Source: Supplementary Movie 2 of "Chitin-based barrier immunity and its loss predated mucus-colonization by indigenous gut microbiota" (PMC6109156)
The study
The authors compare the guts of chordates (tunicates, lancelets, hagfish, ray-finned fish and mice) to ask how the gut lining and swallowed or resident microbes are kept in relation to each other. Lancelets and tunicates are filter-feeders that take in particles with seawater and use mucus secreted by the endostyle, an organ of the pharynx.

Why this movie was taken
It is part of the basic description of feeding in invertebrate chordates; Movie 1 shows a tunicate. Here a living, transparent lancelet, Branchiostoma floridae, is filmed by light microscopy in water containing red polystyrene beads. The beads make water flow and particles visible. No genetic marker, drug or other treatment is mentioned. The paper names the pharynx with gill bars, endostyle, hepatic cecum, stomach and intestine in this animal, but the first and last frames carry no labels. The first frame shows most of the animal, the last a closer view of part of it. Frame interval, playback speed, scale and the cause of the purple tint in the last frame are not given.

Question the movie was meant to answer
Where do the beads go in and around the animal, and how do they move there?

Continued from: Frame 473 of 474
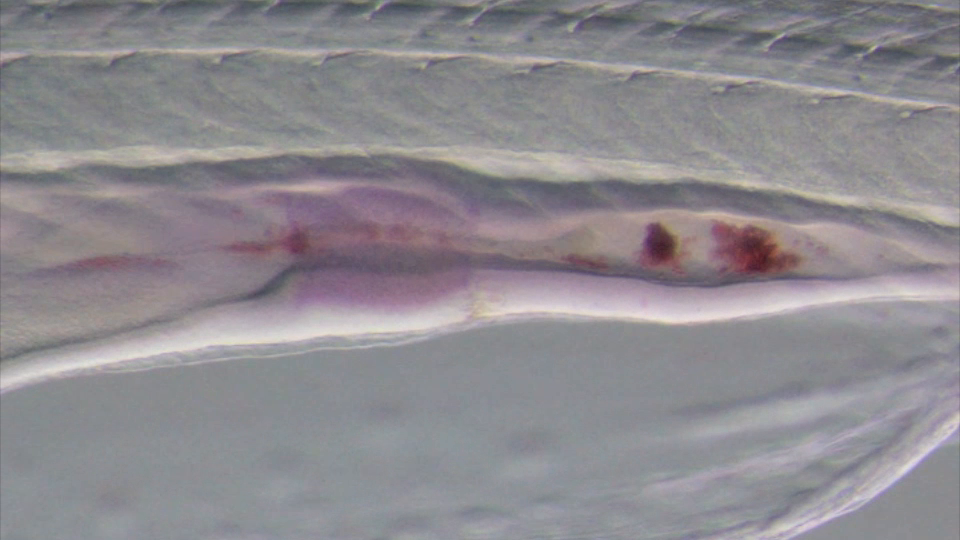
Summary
The lancelet feeds by trapping particles in mucus and moving that mucus to the gut, probably with cilia. In frames 1–97, beads lie along the pharynx roof, where the epipharyngeal groove is expected, with few on the gill bars. The roof line creeps tailward by about one gill-bar spacing, and the thread inside the gut slides back and bunches up against a clump that stays still. A looped strand on the front bars opens into a single oblique thread.

After a cut, frames 98–278 show the roof cord sliding steadily and faster relative to the bars, and its beads entering a dense mass in the gut. A hooked strand on the rear bars is drawn up and back. The mass keeps its length, so incoming cord is probably compacted. Its rear tip swings up and down throughout, each swing shortening from about 12 frames to about 8, probably because the food cord is spinning there.

After a second cut, frames 280–473 show bead clumps farther back in the gut spinning once per 13–14 frames for about 14 turns. They keep their shape and spacing and make no net progress, while bead streaks nearer the head creep tailward toward them. From about frame 410 the contents of the tinted stretch between them swell upward and stay so. The gut wall does not constrict, which favours ciliary drive. The clips may come from different times or animals.

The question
The movie answers this partly. Outside, beads stream headward beneath the animal and curl back below the oral hood; ahead of the mouth most drift away from it, and I could not follow one in (frames 1–97). In the pharynx, beads collect along the roof and move tailward in strands, into the gut mass (frames 1–278). In the gut, beads turn with the food cord at the rear of the mass (frames 98–278) and farther back (frames 280–473), with slow delivery from the front.

Entry at the mouth, lifting of mucus from the endostyle, passage beyond the spinning clumps and defecation are not shown. No distinct jet leaves the atriopore, and beads over the atrium stayed put, so they do not trace outflow. Mucus and cilia are inferred, and without scale or frame interval there are no real speeds.

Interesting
1. Gut beads turn at a fixed angular offset: the headward streak leads the forward clump by about a quarter turn for all 14 turns. The cord may be twisted by a drive nearer the head, such as the iliocolon ring, since the turning first shows within the tinted stretch and is clear behind it; or beads may simply be unevenly placed. The offset is certain, its cause is not. High-speed imaging from two angles, with local inhibition of cilia, would test this.

2. Cord arrives from the front while the clumps spin without advance or breakup, and the contents between them swell. Spin and onward transport may be separately controlled, holding food back for enzymes and compaction. This lancelet species has a chitinous membrane in its intestine [PMC6244291], so either mucus or such a membrane might bind the clumps and keep particles off the epithelium. The spin and slow arrival are certain; function and barrier are guesses. Labelled mucus and chitin, sectioned guts and enzymes that digest each would test whether beads then reach the wall.

3. The oblique pharyngeal strand stretches, its upper end advancing before its lower end. Mucus may resist peeling from the bars while cilia pull above. I am moderately confident, because new mucus or overlapping left and right threads could mislead. Focal stacks with labelled mucus, plus cutting the strand to look for recoil, would test tension.

